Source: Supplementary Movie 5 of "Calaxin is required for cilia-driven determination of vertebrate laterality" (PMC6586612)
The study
The authors made mice lacking Efcab1, the gene for calaxin, a calcium-binding protein associated with the outer dynein arms that drive cilia and flagella. They examine cilia and flagella in several tissues, and also knock the gene out in zebrafish.

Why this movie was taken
It is one of a pair (Movies 5 and 6) comparing fluid flow over the trachea in control and Efcab1 knockout mice. This one is probably the control (Efcab1+/- or +/+), judging by the order, but the caption does not give the genotype. Pieces of trachea, opened and cut into about 3 mm squares, were placed in culture medium with 1 µm fluorescent beads as flow tracers. Bright dots are beads; the grey background is the tissue. Single panel, fluorescence microscope, 20x objective. Recording was at 200 frames per second according to the methods; the frame interval in this file is not stated. The white bar has no printed length (50 µm in the related figure, so possibly the same here).

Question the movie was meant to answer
How do beads move over the tracheal surface, in what direction and how fast, for comparison with the other genotype?

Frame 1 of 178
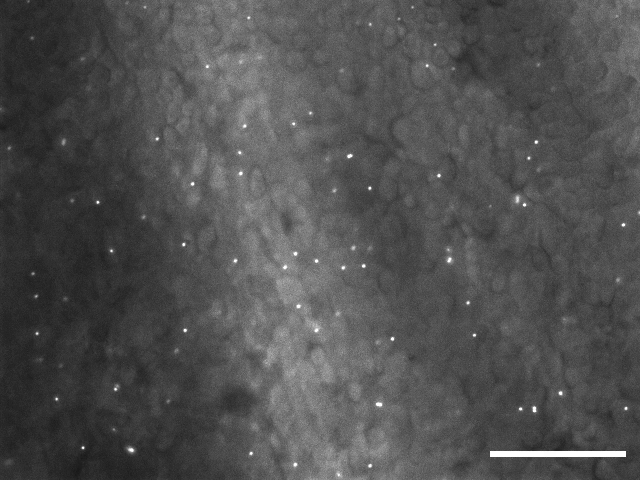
The tissue is the lining of a mouse trachea, opened flat so that its airway surface faces the medium. In this epithelium, multiciliated cells sit among secretory cells, with basal cells beneath. Each multiciliated cell carries many motile cilia, whose dynein arms slide microtubule doublets past one another to bend the shaft. Outer dynein arms contribute much of the power and beat frequency, and calaxin is associated with these arms. In the intact airway, aligned cilia push mucus toward the larynx; here they would push culture medium, so bead motion reports the combined output of many cilia.

The epithelium looks like an intact sheet, with rounded cell outlines packed together, roughly 8–10 µm across if the bar is 50 µm. Cilia are not resolved, so ciliated and secretory cells cannot be told apart. The beads are scattered over the whole surface, mostly singly with a few touching pairs. Sharp beads lie near the focal plane and blurred ones above or below it, so they probably sample fluid at different heights, where speed may differ.

One frame cannot show whether the cilia are beating. The beads' round, unstreaked images fit a short exposure as well as still fluid, and the genotype, probably control, remains unconfirmed.

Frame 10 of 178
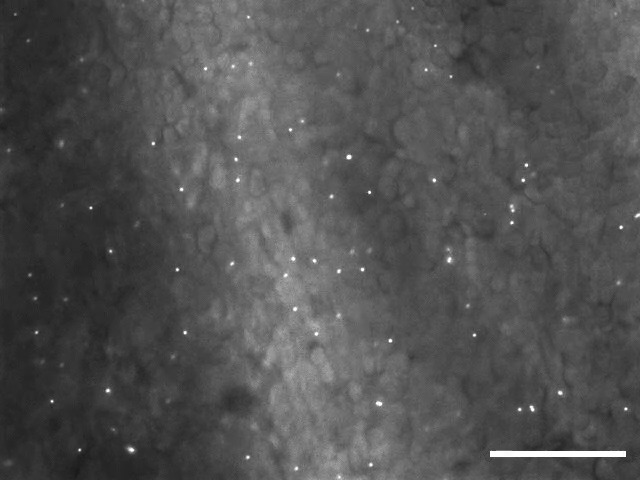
The cilia are probably driving a directed, pulsed flow of medium over the epithelium. Most moving beads head obliquely, down the field and to the left, with a median about 40° left of straight down, unlike Brownian jitter. The cell outlines and several beads stay put, so stage or tissue drift cannot explain the movement. A shared heading suggests that the cells' effective strokes are aligned, as planar polarity arranges them in other tracheae; residual flow in the dish could add a steady drift.

The flow already comes in bursts. Two beads on the right, about 6 µm apart if the bar is 50 µm, surge together by 4–6 µm in two frames, nearly halt together, then surge again about five frames after the first. Steady dish flow would not do this, but nearby cilia beating in step could.

Transport is uneven: the fastest free beads travel about 9–10 µm, many others only 1.5–4 µm. Slower beads may lie nearer the surface or over fewer active cilia, while motionless ones are probably stuck to cells or mucus. Beating itself is unresolved. The unstated frame interval prevents a reliable speed, and the unmarked tracheal axis leaves the larynx direction unknown.

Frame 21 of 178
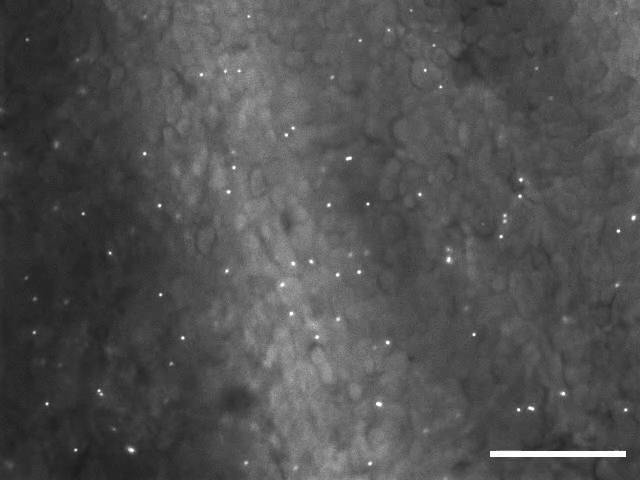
The cilia probably continue to drive a directed flow: free beads keep roughly the earlier heading, and the fastest cover 10–11 µm in 11 frames if the bar is 50 µm, close to the rate before. One of the fastest, left of centre, surges more than 5 µm over four frames, slips back about 1.5 µm, then jumps another 5 µm in two frames. Repeated effective strokes separated by recovery strokes could move a bead this way, although beats are unresolved and a local eddy could also push it back. Most beads advance without such a reversal.

The flow is not uniform. Headings fan out by roughly 45–50°, so local stroke directions or currents may differ. Speed also varies: most beads over the lower third of the field advance only 0–2 µm, whereas many farther up move 3–7 µm. That could mean fewer active cilia there, beads closer to the surface, or more beads sticking. One fast bead outruns a neighbour more than threefold, which favours height as part of the cause.

One bright, nearly stationary spot turns from round to elongated, probably a tethered bead pair tipping over.

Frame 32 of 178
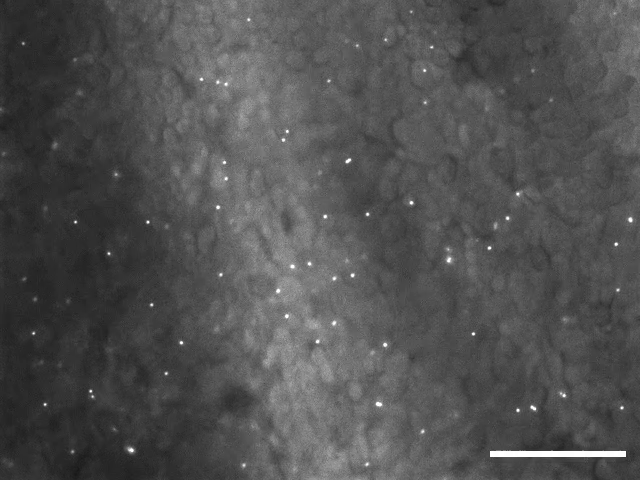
The ciliated sheet probably keeps driving the same downward-left flow, since free beads make net progress while the cell outlines stay fixed. Several beads do so by rocking: one left of centre jumps nearly 4 µm in two frames if the bar is 50 µm, slips back about 1.6 µm, then jumps 2.5 µm, and another right of centre slips nearly 2 µm in one frame before recovering it. About one moving bead in seven slips back this clearly, as recovery strokes near the tips could cause. The fastest bead covers about 13 µm, but each bead samples only its own local current, so this slight excess over earlier intervals does not show faster beating.

The flow now shows signs of a vertical component. This fastest bead blurs as it travels, while another, smaller in displacement, drifts into focus, so beads probably change height above the cilia; a sloping tissue surface could contribute. Three neighbouring beads near the upper edge move roughly 2, 5 and 7 µm, again favouring height or intermittent surface contact over a purely regional difference in cilia.

Toward the lower edge, transport remains mostly slow, yet one close pair moves about 3 µm almost directly leftward, so that region is not uniformly stagnant. A nearly stationary bead doublet tilts and creeps about 1 µm, probably loosely held and turned by shear.

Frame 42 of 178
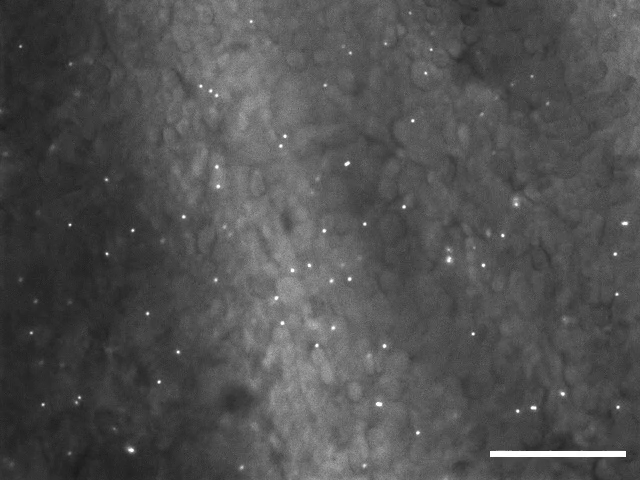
The cilia probably still propel medium downward and leftward, but transport near the surface is saltatory. The fastest bead, again covering about 13 µm if the bar is 50 µm, advances about 4 µm, nearly halts, jumps about 7 µm leftward, then slows. Nearby beads keep advancing while it halts, so the pause is local. On the right, another bead slips back more than 2 µm over two frames and then jumps over 3 µm downward-left in one. That reversal is hard to explain by release from sticky mucus or by crossing layers of different speed, but a recovery stroke followed by an effective stroke would produce it. Without the frame interval, the jump cannot be matched to a beat.

Local currents also diverge and converge: another bead moves about 5 µm straight downward, and the three upper neighbours bunch together because the trailing two outpace the leader.

Toward the lower edge, a few beads on the left travel about 3.5–5 µm, while many toward the right barely move. The lower third as a whole is still slower, with a median of about 1 µm against 2–3 µm above it, so patchy ciliation or adhesion fits.

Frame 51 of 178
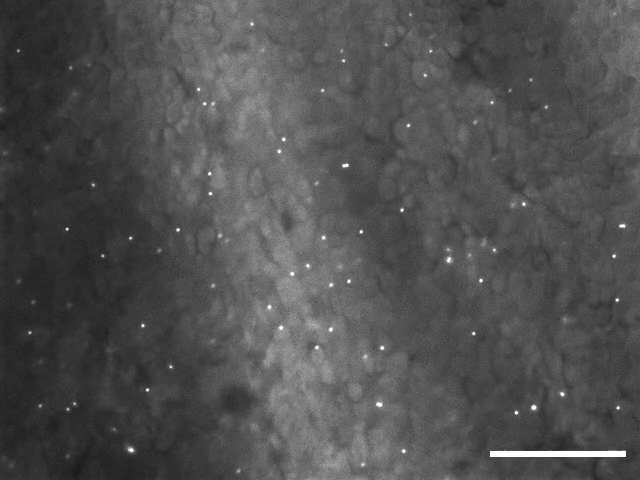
The cilia probably touch, or nearly touch, some of the beads, because another bead now moves back and forth as individual strokes would move it. Left of centre, it drifts about 2–2.5 µm rightward if the bar is 50 µm, against the general flow, jumps about 6–7 µm downward-left within two frames, then almost stops. A slower recovery stroke followed by a fast effective stroke near the ciliary tips could do this. A local eddy or a brief tether remains possible, and without the frame interval the jump cannot be compared with the speed of a ciliary tip.

Other beads surge at different moments. One near the lower edge covers about 4 µm in seven frames, then over 4 µm in the last two. This staggering argues against stage vibration and fits cilia beating out of phase. Since that bead lies close to motionless ones, adhesion or height explains at least some of the immobile beads, although fewer active cilia could still add to the slower transport there.

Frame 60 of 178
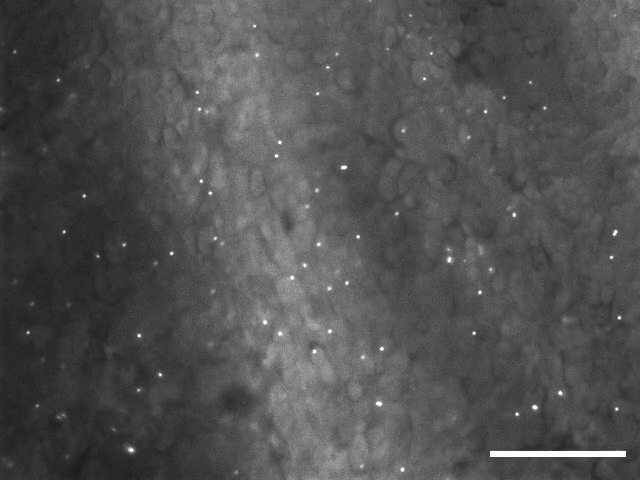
The cilia probably drive the near-surface fluid in pulses, since a bead on the right side of the sheet twice steps downward-left, slips back about 1 µm, then advances again, for a net 5 µm if the bar is 50 µm. This repetition strengthens the earlier case for effective and recovery strokes and makes a single tether release less likely, although an elastic tether or eddies could still rock the bead. A second bead about 20 µm away covers nearly 8 µm in steps separated by near-halts. Another bead higher in the same region glides smoothly, so the pulsing is local; higher above the tips, successive strokes would average out. The steps recur every few frames, but without the frame interval they give no beat frequency, and sparse sampling could distort the rhythm.

Near the right edge, a bead doublet travels about 3.5 µm and turns from horizontal to oblique mostly late in the interval, as unequal flow across it would do.

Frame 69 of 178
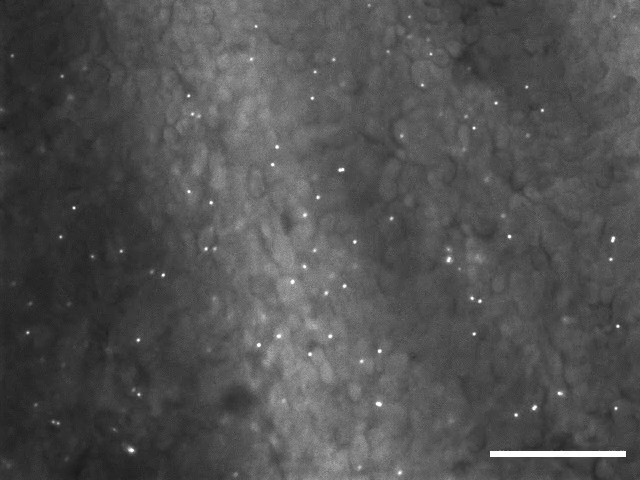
The ciliated sheet probably keeps moving fluid in strokes that reach beads at several sites, since stop-and-go transport now appears on both sides of the field. The fastest bead, on the right, covers about 12 µm if the bar is 50 µm, including nearly 7 µm in two frames followed by a near-halt. It sharpens as it goes, so it probably changes height. A bead on the left waits, jumps over 5 µm, then pauses. So many separate pauses make my earlier idea of release from sticky mucus or tethers less likely as the general cause.

The surges only partly coincide: another bead makes most of its 11 µm early, then slows, which fits locally coordinated cilia that are out of phase across the sheet. One bead advances about 8 µm while another, initially 7 µm away, moves barely 1 µm, so adhesion or height still matters.

Near the upper left, a bead appears to rock 2–3 µm against the flow twice with little net transport, as recovery strokes or an elastic tether could make it do.

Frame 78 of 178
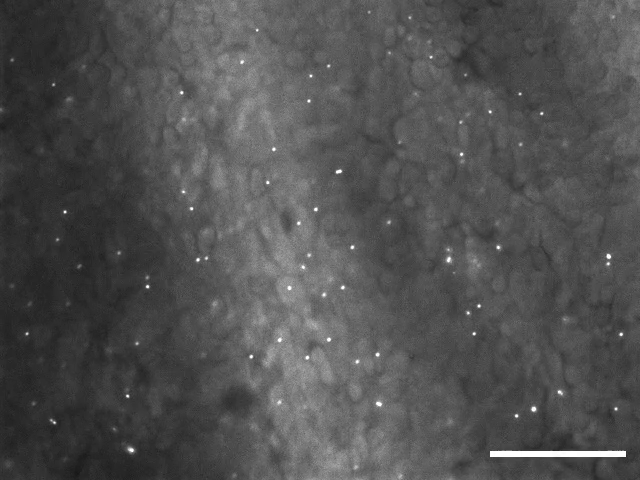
The ciliated sheet probably keeps driving medium downward and leftward in pulses. The fastest bead, upper right of the field's centre, covers about 11 µm if the bar is 50 µm: it barely moves, surges roughly 7 µm in three frames, then slows sharply. Right of centre, another jumps about 4 µm in two frames, slips back nearly 2 µm, then jumps 3 µm about five frames after the first jump, as successive strokes would move it. A bead about 100 µm to the left of the fastest one jumps over 4 µm within its burst and then halts, but others glide through it or move at different times. That argues against stage movement or skipped frames. Over the movie so far, beads less than 10 µm apart tend to surge together, whereas beads more than 40 µm apart show almost no shared timing, so this distant match is probably chance and coordination probably spans only a few cells.

Vertical shear gains firmer support on the left, where a sharp bead travels about 7 µm and draws level with a blurred neighbour that moves only about 3 µm. The defocus places them at different heights, though not which is higher. Near the right edge, a doublet similarly closes in on a slower single bead, while a bead below them heads downward and slightly rightward, so local currents still diverge.

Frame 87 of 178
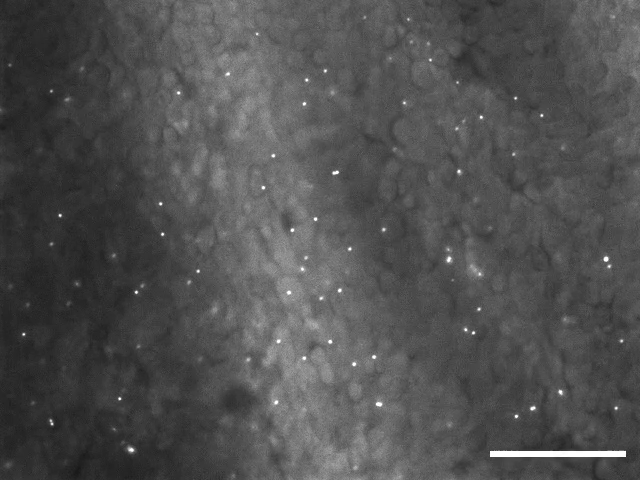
The ciliated sheet probably still drives medium downward and leftward in strokes, and two neighbouring beads left of the field's centre show how local their timing can be. They start about 7 µm apart, less than a cell's width if the bar is 50 µm. One jumps about 6 µm in two frames, stalls and slips back over 1 µm, then jumps another 5–6 µm, covering about 14 µm in all. The other slips back while its neighbour finishes its first jump and advances mostly while that neighbour stalls or restarts. Cilia beating with a phase lag, as in a metachronal wave, could stagger them; different heights above the tips could too.

A bead right of centre starts almost still and travels about 12 µm, over half of it in the last two frames. Below it, another jumps about 4 µm and halts close to a bead that stays immobile, which again suggests adhesion. Near the upper edge, a bead halts for a frame and then jumps about 2.5 µm within its 7 µm path, so pulses reach that part too, while a bead toward the upper right glides evenly over about 4 µm, so pulsing is not universal.

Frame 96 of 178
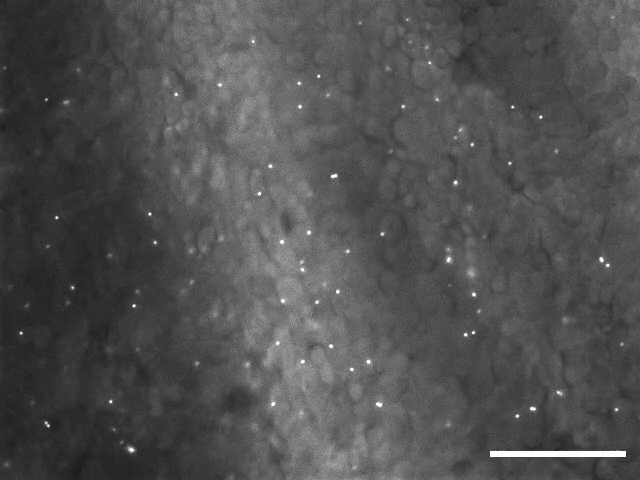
The ciliated sheet probably keeps driving medium downward and leftward, and two beads right of centre are briefly pushed back toward the right, as recovery strokes near the surface could do. The lower bead waits, slips about 2 µm up and right if the bar is 50 µm, jumps about 5 µm downward-left in the next frame, then advances gradually. Around the same frame another bead, some 55 µm away, swerves about 2 µm rightward before resuming, although it never stops moving downward. A bead between them glides smoothly for about 4 µm, and adhered beads stay put, so the stage did not shake. Because beads this far apart have shown almost no shared timing, the coincidence is probably chance, with a shared eddy less likely.

The upper of the two is also the fastest, at 10–11 µm; it covers most of this in four frames, then nearly halts. A neighbour starting about 15 µm away travels a similar total more evenly and heads about 30° more leftward, again indicating locally different currents.

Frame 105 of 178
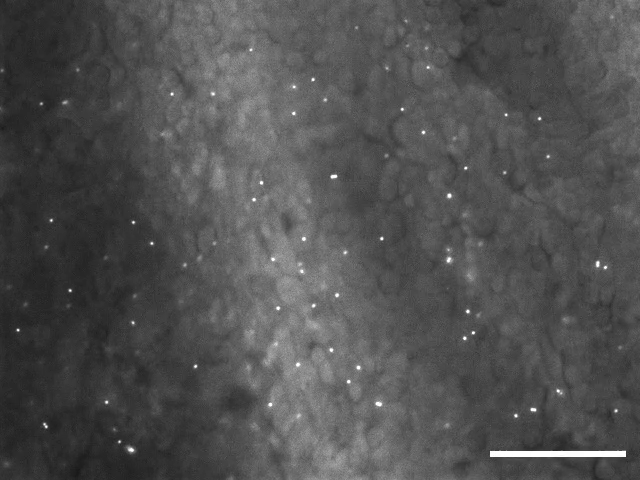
The ciliated sheet probably still moves medium downward and leftward in pulses that neighbouring beads can share. Right of centre, two beads about 20 µm apart if the bar is 50 µm jump about 3.5 and 4.5 µm in the same frame. Both slow, stall or edge back about 1 µm two to four frames later, then resume; they cover about 9 and 13 µm, the second being the fastest in the field. A shared stroke, or strokes nearly in step over two or three cell widths, would explain this better than separate tethers. The faster bead blurs at its jump and refocuses in the next frame, so the stroke may also lift or lower it. A bead below them nearly stops at about the time they resume, then moves about 3.5 µm at the end, which again fits strokes out of phase across the sheet, although beats are unresolved.

Left of the field's centre, one bead sharpens while shifting only about 1 µm; another, nearer the centre, fades with almost no lateral travel. Most other beads stay sharp, so a general focus change is unlikely, though the height direction is unknown.

Two neighbours below centre, about 7 µm apart, move similar distances of 4–5 µm but on headings nearly 50° apart, so flow direction changes within roughly one cell's width.

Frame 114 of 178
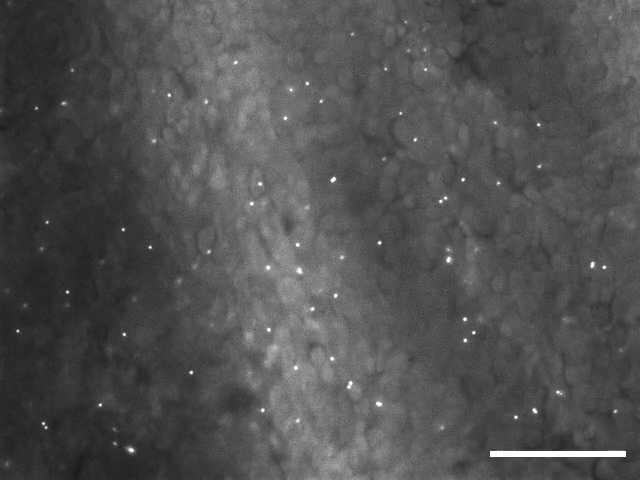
The ciliated sheet probably still pumps medium downward and leftward in strokes that are locally out of phase. Of the two neighbours below centre noted before, the upper bead slips back about 1 µm over several frames if the bar is 50 µm, jumps nearly 5 µm within two frames, then slows. It ends almost touching its partner, which creeps only about 2 µm. A slow recovery stroke and a fast effective stroke would explain that sequence; an eddy could too. A bead about 35 µm away advances, stalls during that same jump, then resumes for a total of about 9 µm.

Local shear also shows in how pairs behave. Right of centre, one bright spot resolves into two beads that separate to nearly 3 µm and then draw slightly closer, so they were probably overlapping or loosely touching. Two slow doublets turn from horizontal to oblique while hardly travelling, probably twisted by flow while held near the surface.

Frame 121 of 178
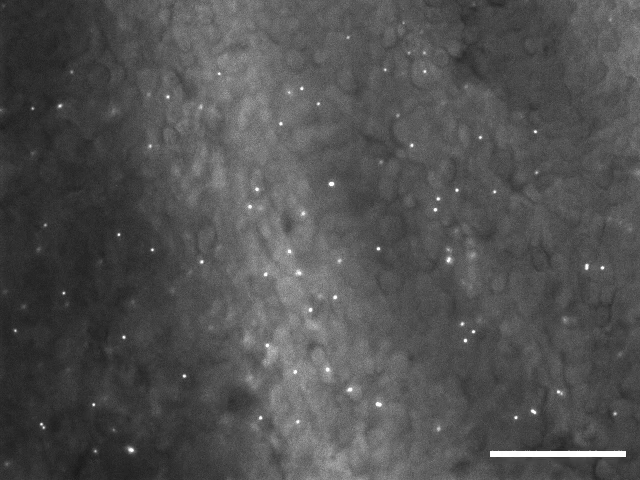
The ciliated sheet probably still drives medium downward and leftward, and a bead right of centre now rocks as near-surface strokes would rock it. This bead belongs to the pair that had just come apart. It first closes on its partner, then slips up and right about 2.5 µm if the bar is 50 µm. It next jumps almost 4 µm downward-left in one frame and rebounds nearly 2 µm, while its partner advances steadily by about 3.5 µm. Their spacing varies from about 1 to 5 µm, which argues against a rigid link. A slow recovery stroke, a fast effective stroke and a start of recovery would fit, as would an elastic tether or eddy.

Two beads nearly 100 µm apart creep and then surge at about the time of that jump, one covering some 5 µm in the last two frames. A bead below centre does the opposite, travelling almost 6 µm downward and then stalling. Strokes are therefore probably not synchronous across the sheet, although a few distant sites may coincide by chance.

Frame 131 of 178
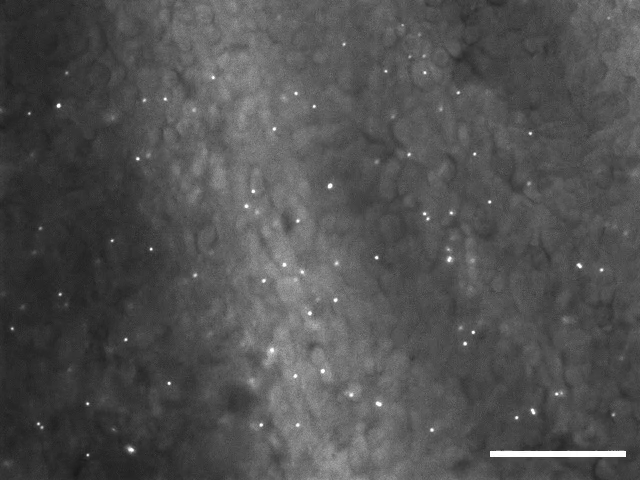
The cilia probably keep kicking near-surface fluid downward and leftward, and the rocking bead right of centre now repeats its cycle. It edges back about 1 µm if the bar is 50 µm, advances about 5 µm, slips back about 2 µm, then jumps about 3.5 µm within one frame and continues. Because it nets about 7 µm and draws level with its partner, which glides steadily over 4 µm, a fixed elastic tether now looks unlikely; alternating effective and recovery strokes fit better. Its surges recur about every five frames, but that gives no beat frequency without the frame interval.

A bead about 9 µm away moves in two steps. The first starts slightly later than the rocking bead's surge, while the second coincides with its jump, as locally coordinated cilia could produce.

On the left, two beads glide smoothly over about 6 µm, probably where strokes average out. Toward the upper right, one bead sharpens while drifting only about 2 µm; below the pair, another blurs nearly in place, again suggesting vertical movement.

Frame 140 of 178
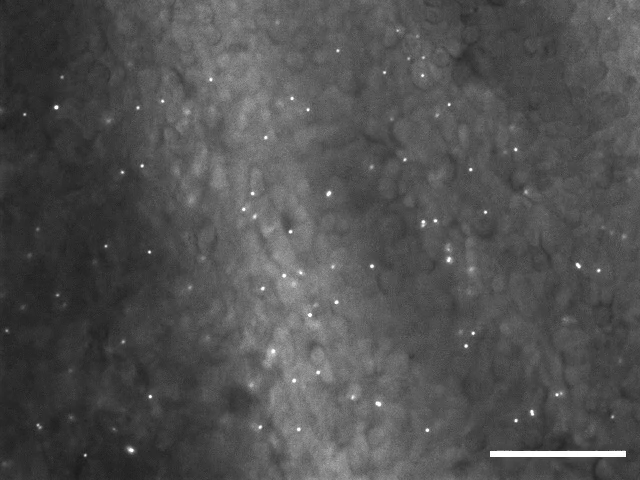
The ciliated sheet probably still drives medium downward and leftward in pulses, but the regular rocking right of centre fades. The rocking bead and its partner slip about 0.7 µm rightward if the bar is 50 µm, then drift some 3 µm downward and close until nearly touching. This loss is local: elsewhere beads still surge about every five frames, so these two have probably left the layer swept by ciliary tips or are holding each other back. Their neighbour slips back with them, jumps about 3 µm in one frame, then slows, so these three probably share a local current.

Strokes remain staggered between sites. One bead near the lower left and another on the right each advance, nearly stall or slip back slightly at similar times, then resume about five frames after their first surges, covering about 8 µm. During that stall, a bead in the upper left, nearly still until then, jumps about 5 µm in two frames and then slows to a stop. Its blurred neighbour sharpens while moving about 4.5 µm, again suggesting vertical flow. Such a shared recurrence could follow the beat, but without the frame interval it gives no frequency, and sparse sampling could distort it.

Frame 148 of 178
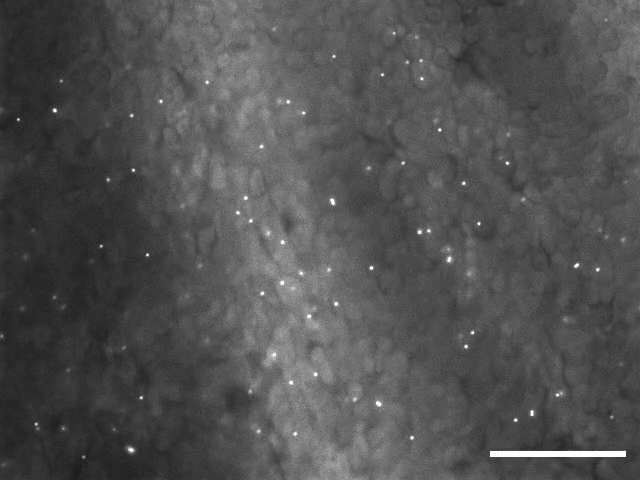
The ciliated sheet probably still drives medium downward and leftward, but local currents now fan more widely. At the centre, a doublet moves about 3.5 µm downward and slightly rightward if the bar is 50 µm, while a bead toward the lower left heads almost straight left. The doublet covers nearly half its path in one frame as it turns, and a bead about 20 µm away quickens in that same frame. Adhered beads stay put, so a shared local stroke or eddy could have moved both.

Right of centre, the former rocking bead overlaps its partner. Together they drift a steady 3 µm without slipping back, so they have probably left the pulsing layer or now move as a loose pair. The fastest bead, above them, covers about 10 µm. It slows as it passes a blurred bead that advances only about 2 µm, again fitting vertical shear, then speeds up. Far below, another bead stalls, then jumps nearly 4 µm in two frames, so pulsing persists elsewhere.

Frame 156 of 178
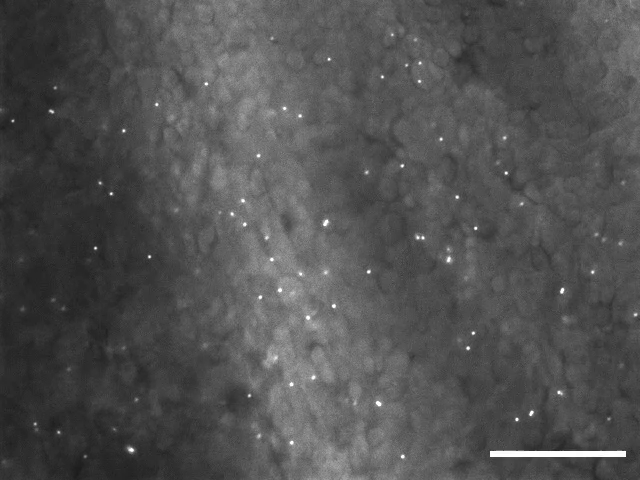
The ciliated sheet probably still pumps medium downward and leftward in out-of-phase strokes. In the upper left, a bead jumps about 6 µm within two frames if the bar is 50 µm, halts, slips back over 1 µm, then jumps about 6 µm again, covering about 12 µm in all. The two jumps start about five frames apart, as successive effective strokes with a recovery stroke between them would place them. A doublet on the right, some 160 µm away, likewise surges, slips back about 1 µm and surges again at about the same time, but the central doublet jumps over 2 µm while the first bead is halted. With adhered beads fixed, the staggering argues against stage motion or skipped frames; the distant match is probably chance.

The central doublet now travels about 8 µm. It shortens to a compact spot as it jumps, then lengthens along the opposite slant, so shear probably tumbles it out of the image plane. The right doublet covers about 10 µm and passes a single bead that moves only about 2 µm, again fitting unequal speeds at different heights. Toward the upper right, a blurred bead sharpens while drifting under 3 µm, consistent with vertical flow.

